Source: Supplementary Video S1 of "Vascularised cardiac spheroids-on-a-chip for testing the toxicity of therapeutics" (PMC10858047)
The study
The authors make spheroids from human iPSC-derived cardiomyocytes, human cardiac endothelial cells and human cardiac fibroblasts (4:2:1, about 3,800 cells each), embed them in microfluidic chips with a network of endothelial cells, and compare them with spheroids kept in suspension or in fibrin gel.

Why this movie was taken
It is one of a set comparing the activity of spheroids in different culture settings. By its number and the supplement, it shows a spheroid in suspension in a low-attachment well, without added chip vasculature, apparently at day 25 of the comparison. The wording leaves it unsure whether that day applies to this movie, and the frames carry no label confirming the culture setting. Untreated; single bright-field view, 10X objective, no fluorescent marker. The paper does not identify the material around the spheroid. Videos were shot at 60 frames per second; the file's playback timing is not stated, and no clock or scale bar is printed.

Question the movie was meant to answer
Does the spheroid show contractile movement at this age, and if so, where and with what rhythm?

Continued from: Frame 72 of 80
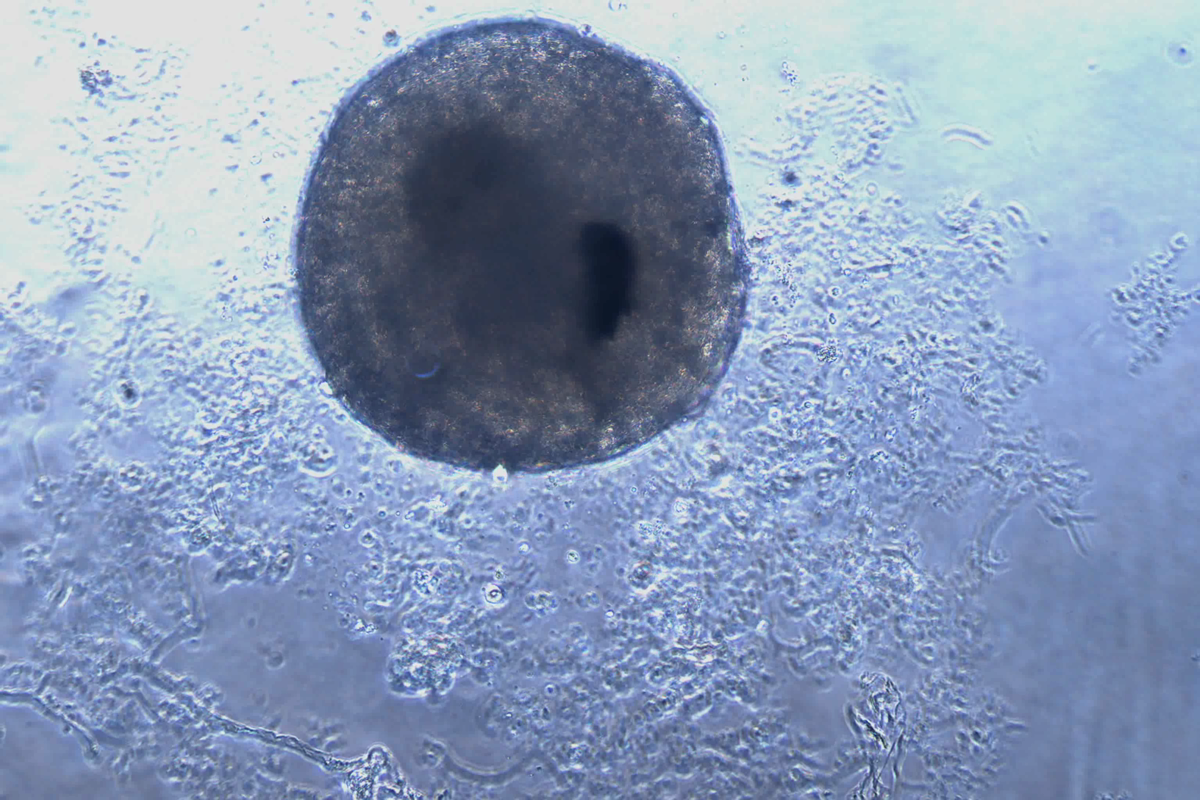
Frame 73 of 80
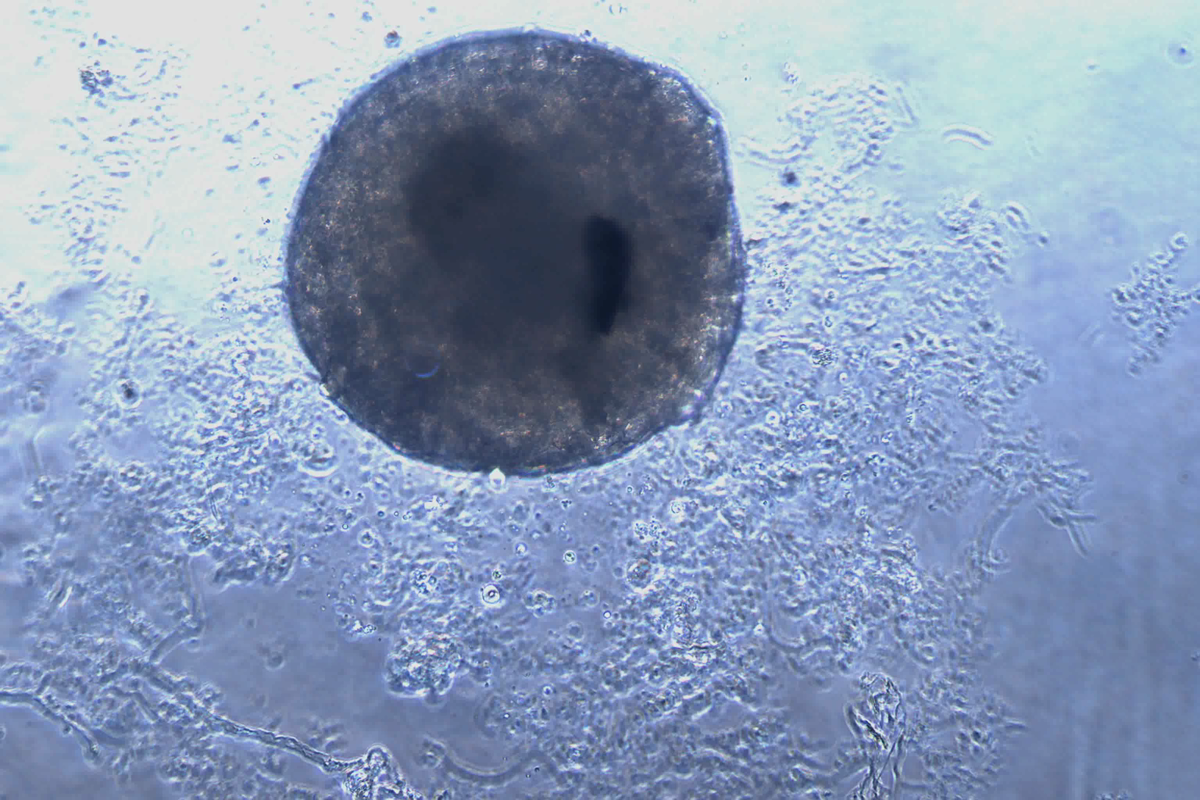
The cardiomyocytes are now in full contraction, as the slight movement on the patch side spreads into a fifth beat. The upper margin drops inward, the flank away from the dense patch bulges and the lower margin pushes slightly down. The patch narrows and shifts toward the upper margin, the lower flank near it puckers, and distant debris stays fixed. The upper margin moves as far as in earlier beats.

The four intervals are now 10, 10, 15 and 15 distinct frames. Two equal long ones after two equal short ones look more like a step to a slower pace than random scatter, though the sample is small. A slower approach to threshold or a new lead pacemaker is probable. The ratio of 3 to 2 also leaves another possibility: a hidden pacemaker firing every 5 distinct frames could drive every second, then every third beat. No local movement shows at the times when blocked impulses would fall during rest, so this remains a guess. The repeated deformation suggests that contraction still recruits much the same tissue; recoil has yet to appear.

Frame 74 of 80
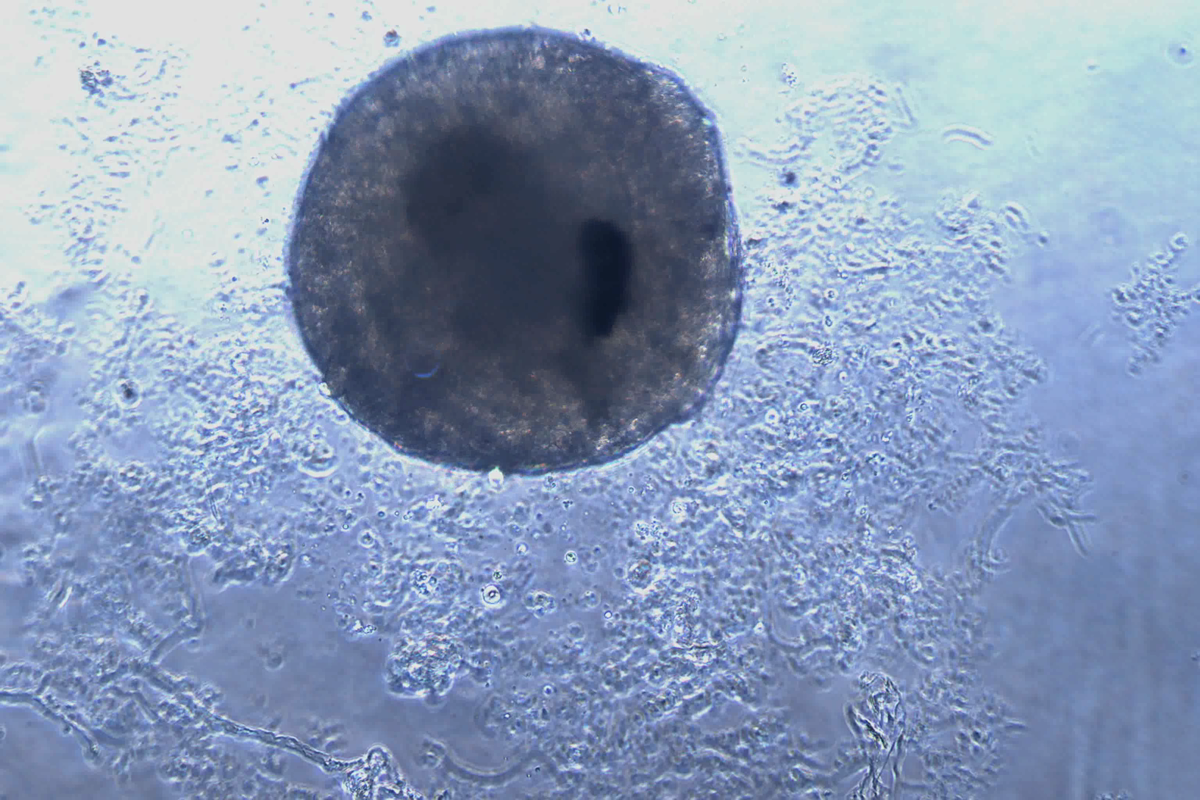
The cardiomyocytes are probably at the turning point of the fifth contraction, with recoil starting in some regions before others. The flank away from the dense patch draws in and the lower margin retreats, while the patch broadens toward the core and shifts away from the upper margin, so the tissue between them lengthens. The upper margin has risen only slightly, the shoulder beside the patch still edges inward, and the interior texture smears with movement.

This mixed state now recurs after both short and long rests, so the uneven recoil seems built into the tissue. I probably gave activation order too much weight: in coupled cardiac tissue, excitation usually crosses a few hundred micrometres within milliseconds to tens of milliseconds, little beside a typical relaxation. Regional calcium removal or matrix stiffness is likelier, unless conduction here is unusually slow. Movement along the viewing axis could still contribute, and full relaxation awaits the upper margin's return.

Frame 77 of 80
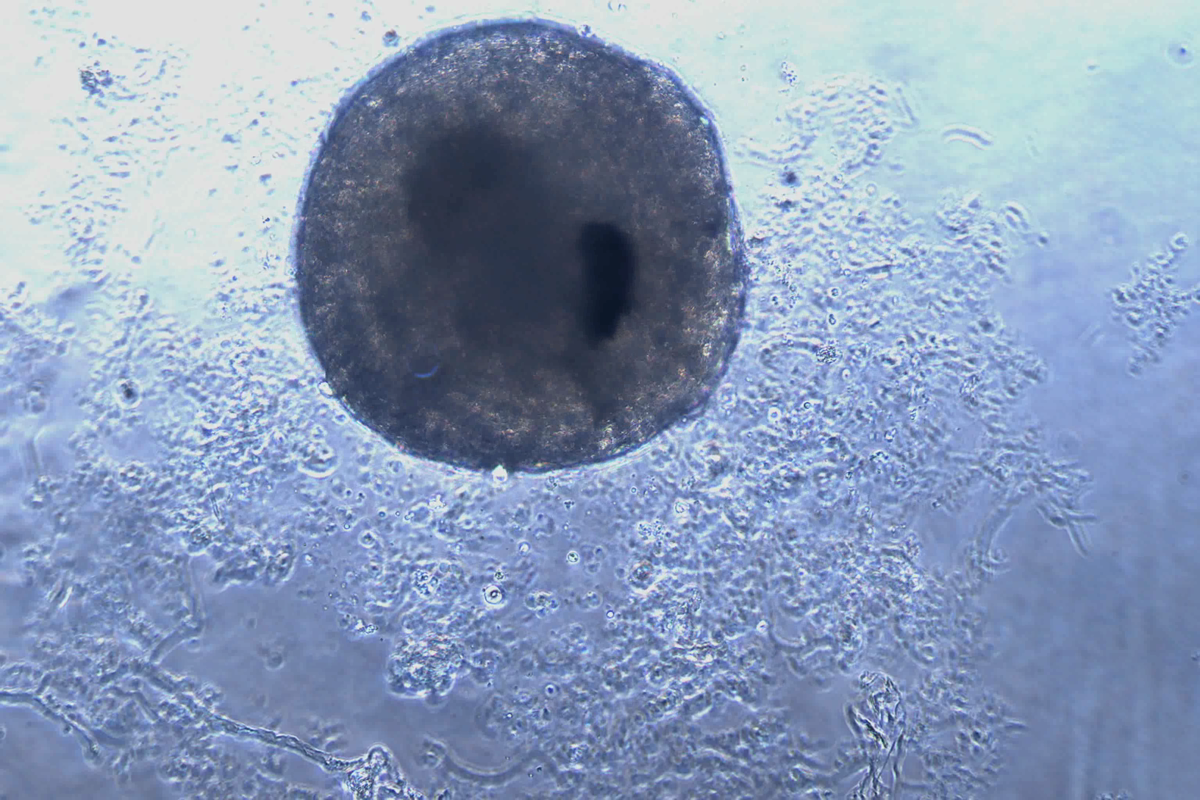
The cardiomyocytes are completing their fifth relaxation, and the upper margin now makes its delayed outward return. After a repeated frame, one larger recoil lifts that margin, draws in the flank away from the dense patch and smooths the puckered lower flank. The patch's lower end moves away from the upper margin, the texture sharpens, and a smaller recoil follows. Calcium clearance and crossbridge detachment probably permit this recoil, with compressed tissue and matrix supplying the restoring force.

The mixed state at the turning point may owe much to movement along the viewing axis. There the tissue had narrowed by about 1% across while its height had hardly recovered, so tissue of nearly constant volume must have shifted elsewhere, and regional differences in relaxation are not required.

Five contraction-relaxation cycles now support beating of the spheroid, with no separate twitching patch between beats. The cause of the uneven timing is less settled, because even the shorter interval would place the next onset near frames 86 to 87, beyond the movie's end. A lasting change of pace therefore cannot be separated from irregular pacemaking.

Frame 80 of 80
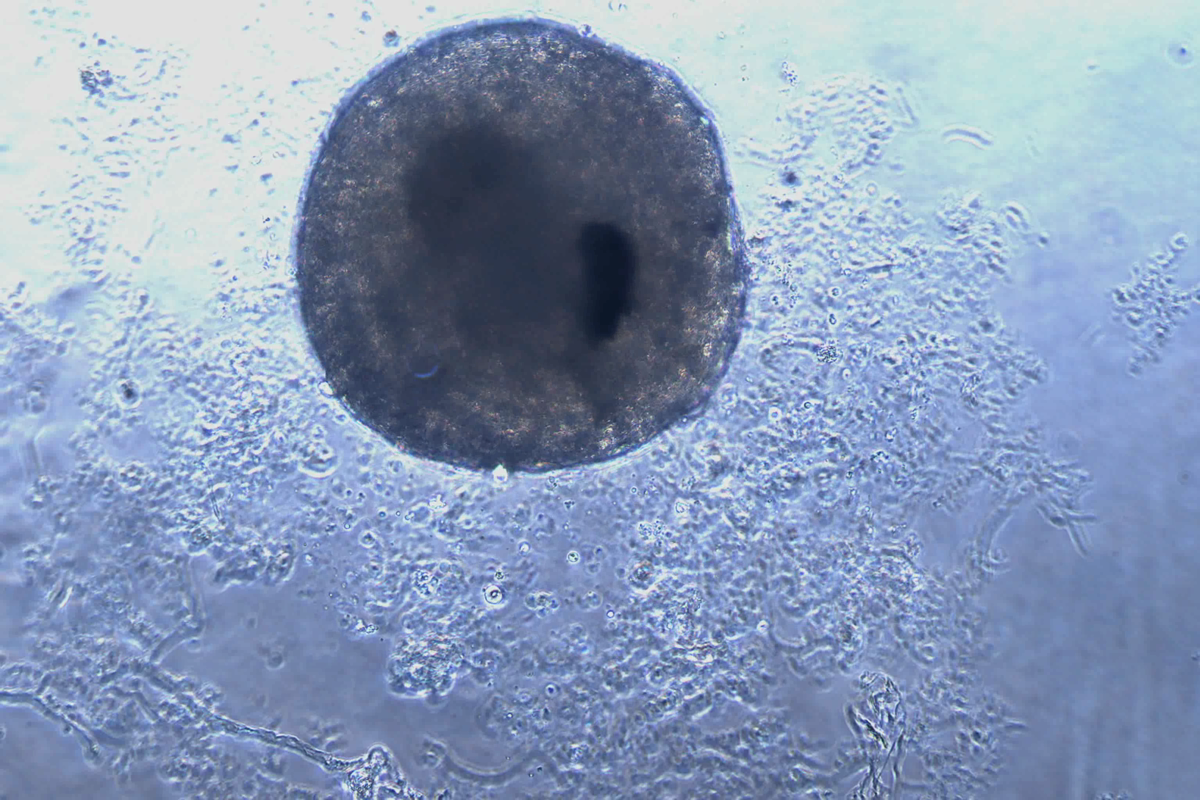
The cardiomyocytes have finished their fifth relaxation and the spheroid is back at rest. The flank away from the dense patch draws in very slightly, while the upper margin, the patch and the surrounding debris barely change. This faint settling matches the slow tail of earlier beats, when most crossbridges have probably detached and matrix and cell contacts finish recoiling. No sixth contraction has begun, which is expected well before even the shorter interval has passed.

The spheroid therefore does contract: five beats, each with recoil, repeat nearly the same deformation, with intervals of 10, 10, 15 and 15 distinct frames. The pace changes between the second and third intervals, but the rate in real time and the cause remain open.

Non-contracting regions, including the dark core, could be moved passively by shortening neighbours, so shared movement does not show that all of the visible tissue is active. It fits electrically coupled myocytes, but calcium or voltage imaging would be needed to map active tissue and locate the pacemaker.

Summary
The spheroid works as a small, self-exciting cardiac tissue. In such tissue, pacemaking cardiomyocytes depolarise, gap junctions spread excitation, and calcium drives sarcomere shortening. Calcium removal then lets crossbridges detach, and elastic cells and matrix restore shape. Bright-field shows only the mechanical result.

Five contractions reached full deformation at frames 5, 19, 32, 53 and 73; slight movement came first at frames 4, 17, 51 and 72. Each beat drew the upper margin inward by about 3% of the spheroid's height, bulged the flank away from the dense patch, pushed the upper shoulder outward and puckered the lower flank near the patch (frame 19). Recoil followed over about frames 6–9, 20–23, 33–38, 54–57 and 74–77, fast with a slow tail. The upper margin lagged behind the patch in every recoil. Between beats the tissue held nearly the same relaxed shape (frames 48, 68, 80), so no lasting contracture appeared. The file repeats about one frame in four at a steady cadence; without repeats the intervals are 10, 10, 15 and 15 frames. Pacemaking probably slowed or varied. Times in seconds are unknown.

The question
Yes, the spheroid contracts. Five similar deformations, each with recoil while distant surroundings stayed almost fixed, rule out simple drift. The movie answers this part clearly.

It answers location partly. Movement involves the margins, shoulder and interior patch together, with no separate twitching region between beats. In the first, fourth and fifth beats the patch side moved first or among the first. Bright-field cannot distinguish active myocytes from passively moved tissue or locate the pacemaker.

It also answers rhythm partly. Two equal short intervals precede two equal long ones. The frame cadence and recoil speed stayed steady, so uneven playback is an unlikely cause, but four intervals cannot separate a lasting change from irregularity. If each distinct frame lasted one-sixtieth of a second, the spheroid would beat about four to six times per second. Other human iPSC-cardiomyocyte spheroids beat at 0.33 to 1.26 per second (PMC12900431), so the file is probably not real-time at that rate. Nothing in the frames confirms day 25 or the suspension setting, and one spheroid cannot compare cultures.

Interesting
1. The interval steps from 10 to 15 distinct frames while the deformation keeps its size and pattern. A new pacemaker, slower depolarisation or a hidden faster pacemaker blocked more often could explain this. Another suspended spheroid in the same set (Video S9) beats at nearly even spacing with the same file cadence. Confidence is high for the counts and low for the cause. Longer timestamped recordings with voltage or calcium imaging would test it.

2. The same flank bulges and shoulder juts out at every beat, and the upper margin repeatedly recoils late. Aligned myocytes, stiff matrix or movement along the viewing axis could shape this. Small movement on the patch side precedes the rest at frames 51 and 72, which could mark early activation or easier displacement. Conduction at 5 to 18 cm per second in engineered human tissue (PMC9583221) should cross the spheroid quickly, so mechanics may explain it. I am confident in the repetition but not its cause. Volumetric strain and calcium imaging, then troponin and collagen staining, could separate these.

3. At each beat, material beside the patch-bearing flank is drawn toward the spheroid and material below slides sideways, by up to a third of the upper margin's movement, fading within about half a spheroid diameter (frames 19–20). On the bulging side nearby material moves slightly inward as the margin moves out. This favours adhesive pulling over fluid pushed aside, so the spheroid may be partly tethered despite the apparent suspension setting. Confidence is moderate. Tracer beads, matrix staining and cutting the attachments would test it.

